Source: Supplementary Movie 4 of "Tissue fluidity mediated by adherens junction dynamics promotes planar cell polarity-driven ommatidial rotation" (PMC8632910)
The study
The authors film the developing eye in living Drosophila pupae. Groups of photoreceptor precursors (ommatidial pre-clusters) normally turn by 90° among surrounding interommatidial cells. They compare control eyes with eyes that have too little or too much of the kinase Nemo (Nmo).

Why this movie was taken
It is the Nmo gain-of-function case (eye-specific overexpression; sev-Gal4 is the eye driver listed). E-cadherin::GFP (white/grey) marks cell junctions; thin white lines are the computer segmentation. All panels follow the same pre-cluster. Top left: cluster cells, red, for apical area. Bottom left: interommatidial cells scored for division (green) or delamination (orange; colours inferred from the paper's figures). Top middle: selected interommatidial cells in arbitrary colours, for neighbour exchange. Right, enlarged: dots are current cell centres and lines their past paths, in arbitrary colours. Projected confocal planes, one frame per 10 min, about 22 °C; clock in h:min, 00:00 to 05:40. No scale bar.

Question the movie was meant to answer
When Nmo is overexpressed, how do the cluster and the cells around it behave over time?

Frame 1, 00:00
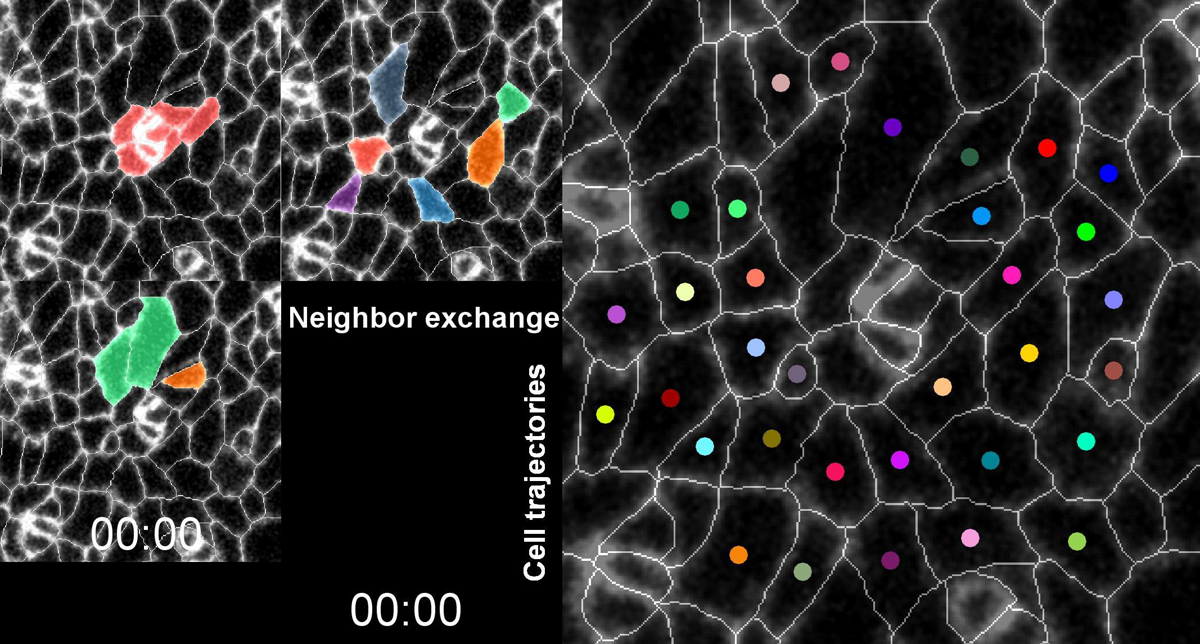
The tissue is a pupal eye epithelium in which photoreceptor precursors, already grouped into a pre-cluster, must turn together while staying joined by E-cadherin junctions to the interommatidial cells around them. Rotation therefore needs neighbours to yield, by deforming, exchanging contacts, dividing or leaving the sheet. In earlier work, Nemo and E-cadherin both promote rotation, and Nemo probably acts through cadherin-based adhesion. sev-Gal4 drives strongly in R3/R4, R7 and cone cells and more weakly in R1/R6 (PMC6731590), so extra Nemo probably acts mainly inside the cluster, with neighbours responding mechanically. The movie asks whether it changes cluster shape, turning or the surrounding flow.

At the start, eight cells are already joined in the cluster. Their layout suggests a five-cell pre-cluster with later recruits: three small, E-cadherin-rich apices at the core (probably R2, R8 and R5), a broad pair on one side (probably R3/R4), and on the other side two flanking cells and one long outermost member (probably R1/R6 and R7). These identities are inferred from position only. The outermost member stretches the group to one side.

Interommatidial apices are larger, uneven and outlined more faintly. Two adjoining cells scored for division have very large apices, perhaps swelling before mitosis; one of them is also among the six cells chosen for neighbour exchange. A small wedge-shaped cell beside the cluster is the one scored for delamination. No paths exist yet, so rotation cannot be judged.

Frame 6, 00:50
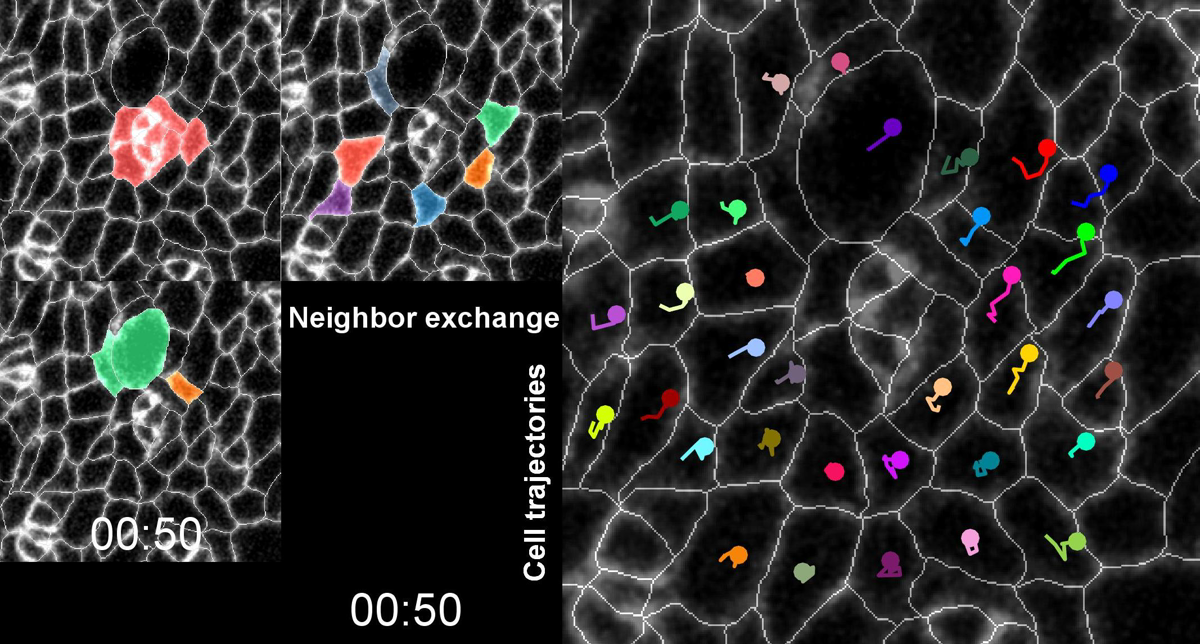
One of the two interommatidial cells scored for division is now rounding up for mitosis. Between 00:30 and 00:50 its angular apex becomes a smooth oval, while the other cell scored for division, which is also the nearest of the cells chosen for neighbour exchange, is squeezed into a sliver along its side. Rising cortical tension and pressure probably drive this, as in other epithelia, which supports the premitotic swelling suggested earlier; no furrow is visible yet.

Meanwhile the pre-cluster becomes rounder, with its aspect ratio falling from about 2 to 1.3, but it does not shrink: after dipping at 00:20, its apical area ends about 10% above the start. Its outermost member shortens and swings clockwise toward the core. This is a change of shape more than proof of whole-cluster rotation. The cell scored for delamination narrows by about a quarter but keeps its apex.

The dots stay fixed, so they mark starting positions and the free line ends show where cells are now. Neighbours on the protruding side moved furthest, inward and along the cluster's flank. Those on the opposite side drifted the same general way, so no circular flow has emerged.

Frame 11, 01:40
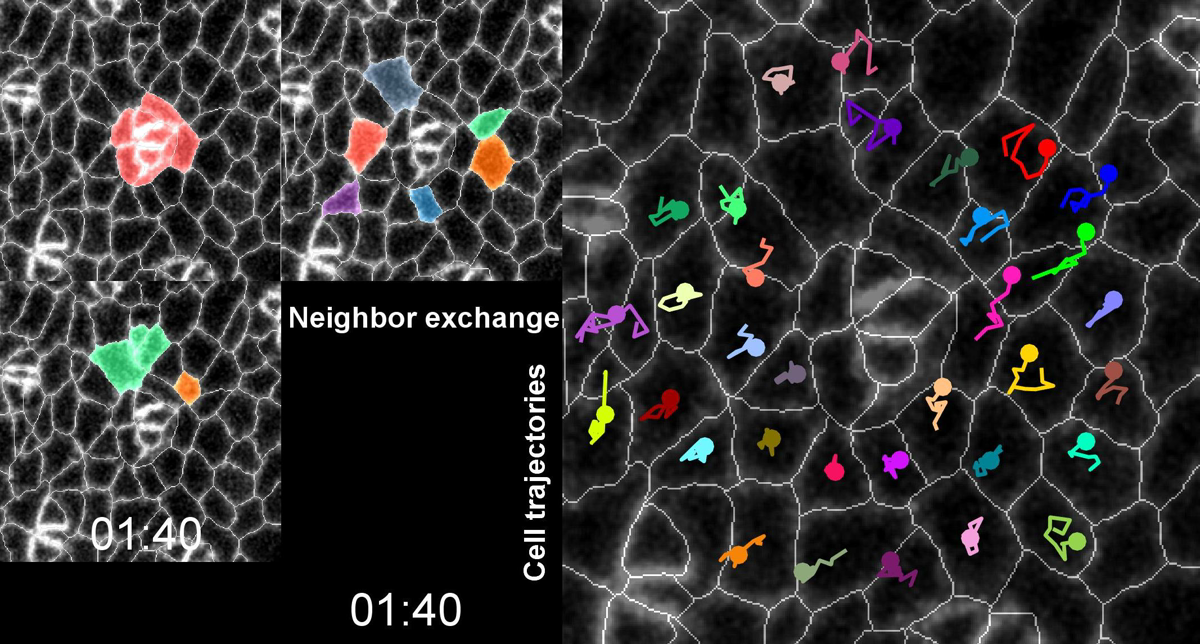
The mitotic interommatidial cell completes division, relieving pressure on its neighbours. It stays rounded through 01:10; by 01:20 its broad apex has been replaced by two smaller adjoining apices, its daughters, which narrow further by 01:40. Furrowing apparently fell between frames. The squeezed neighbour re-expands within one frame, as expected of elastic deformation rather than permanent rearrangement.

The pre-cluster draws its outermost member in gradually, until by 01:40 it lies nearly flush and the group is rounder. The E-cadherin-rich core junctions resolve into a clearer pattern but barely turn after 01:00, so the shape change still outweighs rotation. Surrounding paths are mostly short zigzags and loops, with limited inward drift persisting on the formerly protruding side; no coherent circular flow appears.

The cell scored for delamination doubles its apical area by 01:20, then halves it again by 01:40, so the earlier narrowing was not the start of steady extrusion. Its apex probably fluctuates under changing tension before any committed constriction.

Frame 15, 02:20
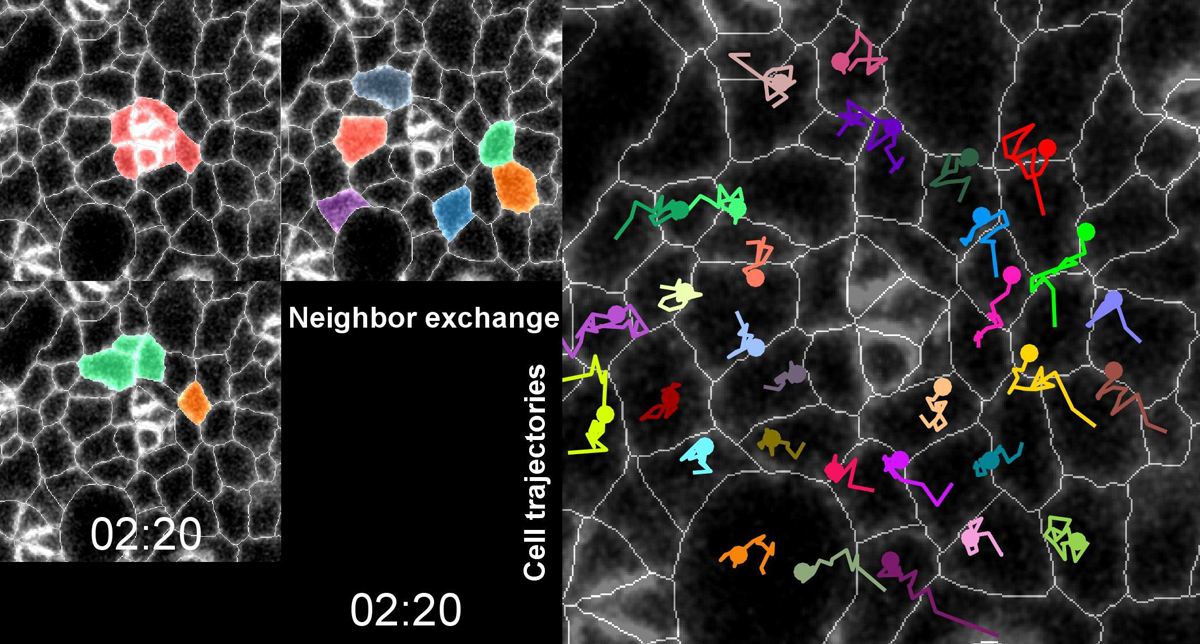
Cell division is now the main disturbance around the pre-cluster. An interommatidial cell near its lower flank, between it and the adjacent pre-cluster, has a large, smooth, round apex at 02:20 after still being angular at 02:10, consistent with mitotic rounding. Its neighbours' paths lengthen and fan outward, suggesting mechanical pushing. Another cell appears round at 02:00, farther away, and is no longer so by 02:10.

Not all motion comes from this rounding: several cells on the formerly protruding side already shift toward the lower flank at 02:10, and more follow by 02:20. That is locally clockwise, but cells near the rounding one diverge instead, so no flow encircles the cluster.

The pre-cluster contracts, and its outer member slips clockwise and protrudes again at a new angle, so the earlier flush shape was temporary. Core E-cadherin junctions keep nearly the same orientation. Two selected neighbours touching at 02:10 have separated by 02:20, a contact loss that may yet reverse. The cell scored for delamination re-expands, with no committed extrusion.

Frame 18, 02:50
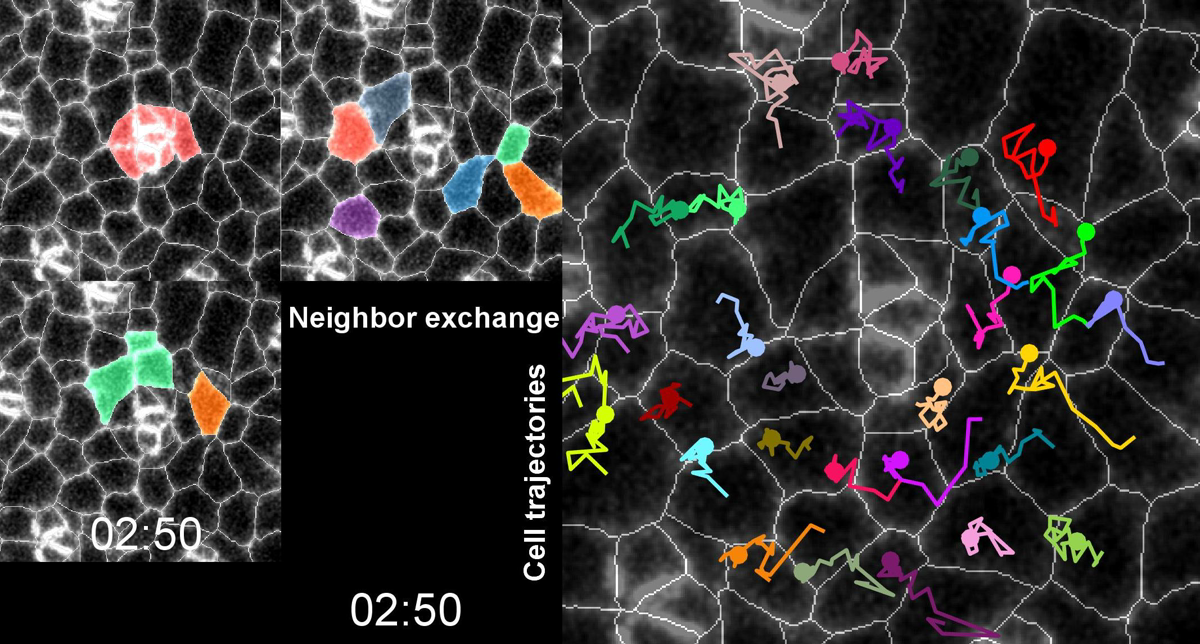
Two interommatidial cells beside the pre-cluster leave the sheet, and their loss remakes the contacts on that flank. One lies between two selected cells: its apex, already flattened at 02:20, is a small crescent at 02:30 and gone at 02:40. Its path ends, and the two selected cells close together along a broad new border. A cell just beyond it shrinks the same way and is gone by 02:50. Neither is scored for delamination, but steady shrinking to nothing is what delamination looks like at the apex. This new contact therefore comes from losing the cell between, not from a simple neighbour swap.

Below the cluster, the rounded cell divides. Its apex stays round through 02:30, but by 02:40 smaller angular apices, presumably its daughters and neighbours, fill the space, and the selected cell squeezed beside it re-expands. Another selected cell shifts up the flank and by 02:50 reaches the pair on the formerly protruding side, an apparent neighbour exchange.

The pre-cluster gains little rotation. Its outermost member is drawn in at 02:40, swinging back counterclockwise, and projects again at 02:50, while core junctions keep nearly the same orientation.

The cell scored for delamination narrows at 02:30 but by 02:50 has twice its starting apical area, still uncommitted to extrusion.

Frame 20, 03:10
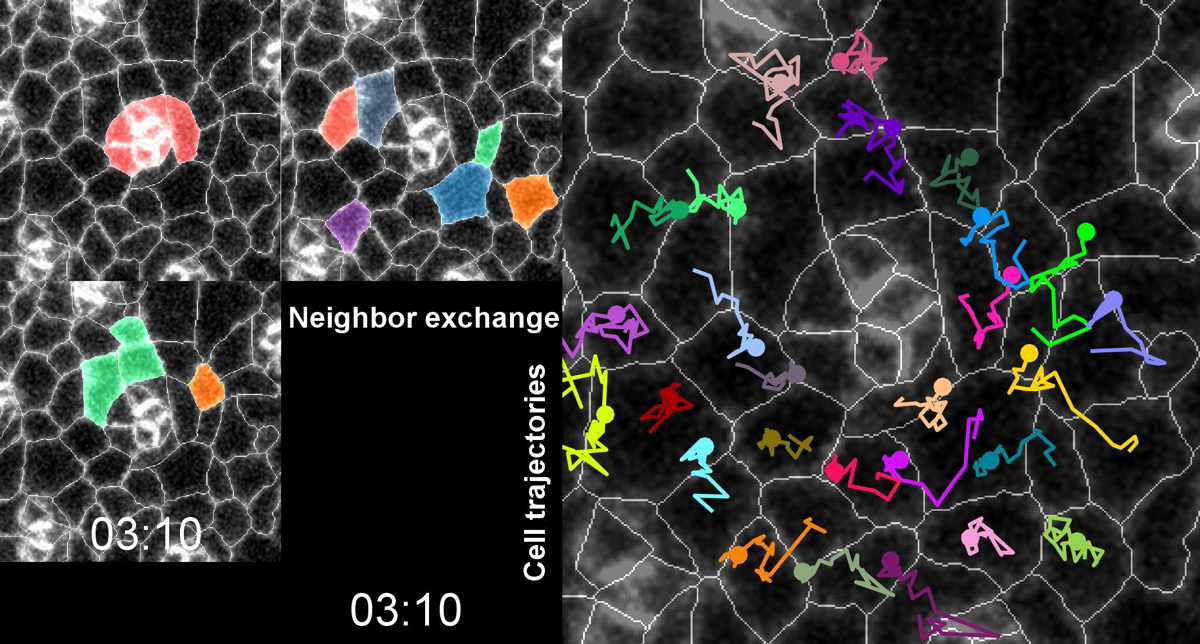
Neighbour exchange now loosens the interommatidial ring on the pre-cluster's formerly protruding side. The three selected cells still meet at 03:00, but by 03:10 an unlabelled neighbour separates one from the other two, which keep only a narrow contact. The largest of the three broadens beside the cluster, so local tension or crowding probably shifts as contacts remodel. On the opposite flank, the selected pair stays joined along a lengthened border as one cell narrows.

The pre-cluster again draws its outermost member in, and its outline smooths at 03:00; by 03:10 that member curves along its flank like a crescent with a notch beneath. Core E-cadherin junctions change shape slightly, too little to establish rotation. Some neighbours below it shift in a locally clockwise sense, but others above move the opposite way, so motion remains uncoordinated.

The cell scored for delamination loses more than a third of its apex by 03:00, then regains a little. At 03:10 it is smaller than at 02:50 but still about half as large again as at the start, so this is another fluctuation and not yet net constriction.

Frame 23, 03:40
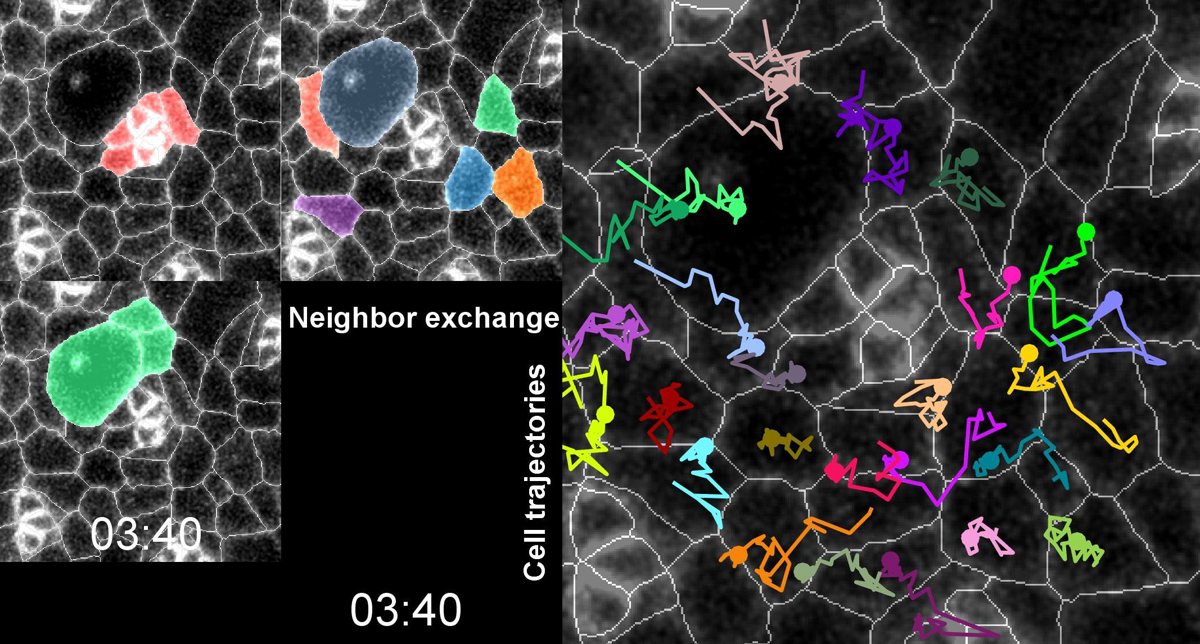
The second of the two interommatidial cells originally scored for division now rounds up beside the pre-cluster, while the cell scored for delamination leaves the sheet. The pre-mitotic cell is still angular at 03:30, yet by 03:40 it has an enormous, smooth apex. Cortical tension and pressure probably drive this, and its selected neighbour is flattened into a crescent as several nearby paths jump outward.

The pre-cluster, compact until 03:30, is squeezed into an elongated, oblique form along the mitotic cell's flank, so the tilt of its outline at 03:40 is imposed from outside. The line through the three core cells already leaned about 15° counterclockwise at 03:20 and 03:30, before the squeeze, which may be the first sign of a slow turn; frame-to-frame wobble of about 5° leaves this uncertain.

The scored cell's apex is gone by 03:20, its neighbours meet where it was, and its own path ends. Its apex was larger at 03:10 than at the start, so final constriction took less than 10 min, unlike the stepwise shrinking of the cells lost on the other flank. A selected neighbour then broadens and shifts into the vacated area, and by 03:40 it has separated from the other two, which have regained contact with each other.

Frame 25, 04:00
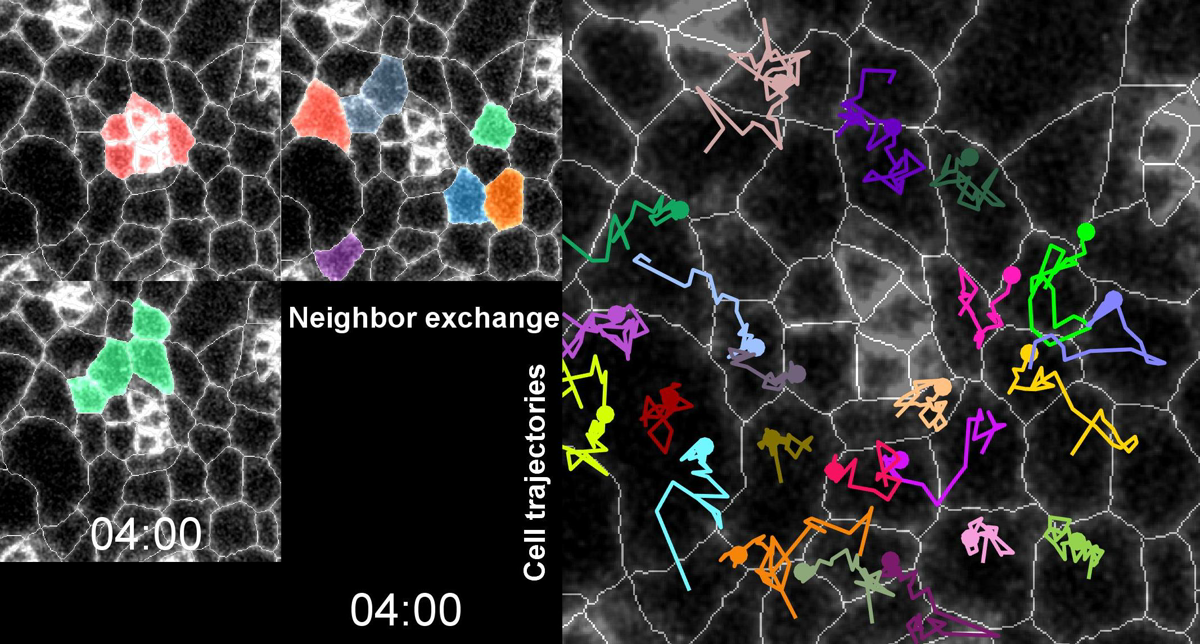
The second scored interommatidial cell completes division, and the pre-cluster springs back as its pressure is lifted. At 03:40 the mitotic apex fills the cluster's flank; by 03:50 two joined daughters lie end to end along that flank. The division group now numbers four, so cytokinesis fell within one 10 min interval. The selected neighbour flattened into a crescent re-expands at once and is broad by 04:00, still touching a daughter.

The pre-cluster goes from oblique and stretched to compact, with a small point toward the upper daughters, and its E-cadherin-rich core becomes more upright. This quick recovery supports the view that the tilt was imposed from outside; it is elastic recoil rather than rotation.

Pressure now builds elsewhere. A cell farther down that side, still angular at 03:50, has a huge, smooth apex at 04:00, probably mitotic swelling. The nearby selected cell is displaced and paths there jump away from the cluster. On the opposite flank, the rejoined pair holds its border while the third cell stays apart.

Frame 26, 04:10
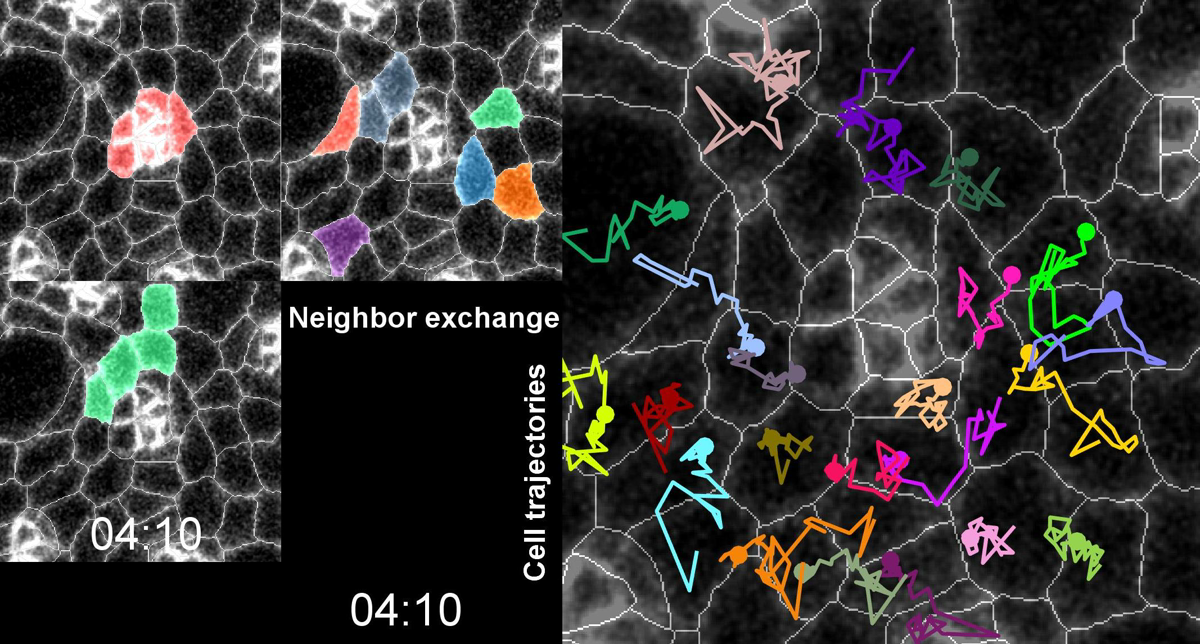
Mitotic pressure shifts to a different part of the ring. The swollen interommatidial cell down the pre-cluster's flank no longer has its huge apex at 04:10; several smaller angular cells fill the space, so it probably divided within this one interval. The selected cell beside it broadens and moves in. At the same time, farther up that side, another cell acquires a very large, smooth apex, probably mitotic swelling, and flattens the adjacent selected cell into a thin wedge.

The daughters and sister-labelled cells, four in all, are pressed into an arc along the pre-cluster's flank. The cluster loses its point and becomes an oblique oval with outer members at both ends, while its E-cadherin-rich core changes little. This again looks like squeezing rather than active rotation.

On the far flank, the selected pair stays joined by a shorter border. One of them elongates almost to the separated third cell, but no new contact is clear.

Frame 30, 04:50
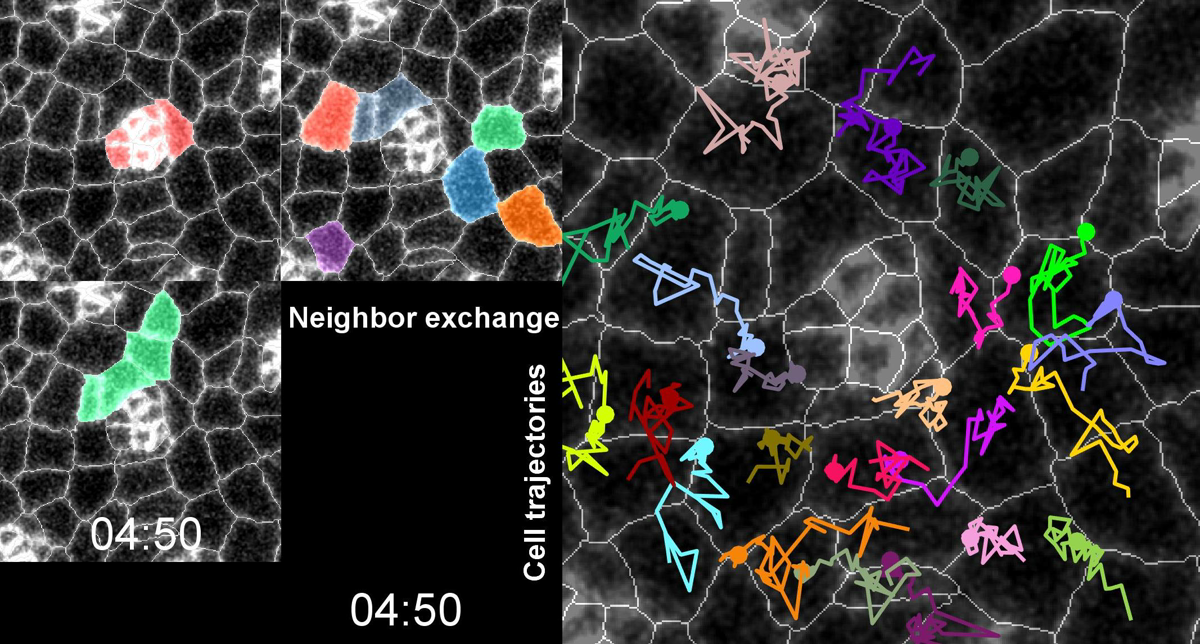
The pre-cluster is still buffeted by dividing neighbours, but it is also beginning to constrict. The swollen interommatidial apex on its flank is gone by 04:20, probably through division, and the flattened selected cell beside it immediately broadens. A cell beyond the cluster's opposite shoulder is already large at 04:20 and becomes huge at 04:30, as does another on the near side. The first compresses the uppermost member of the division group into a wedge. By 04:40 both huge apices are gone, replaced by smaller angular cells, and the wedge re-expands by 04:50, again consistent with mitosis and elastic recoil.

On the far flank, the separated selected cell regains contact with the pair by 04:20, but that border then narrows almost to a point. The separation was therefore reversible, and the renewed contact is weakly established.

The pre-cluster loses about a fifth of its apical area between 04:10 and 04:50, as the broad pair opposite the outermost member narrows. The line through its core cells leans 13–15° counterclockwise from 04:20 on, roughly 10° more than in the first hours, while the broad pair itself has not turned. That is at most a partial, slow turn. Some flank cells shift in a locally clockwise direction, but others oppose them, so coordinated circular flow is still absent.

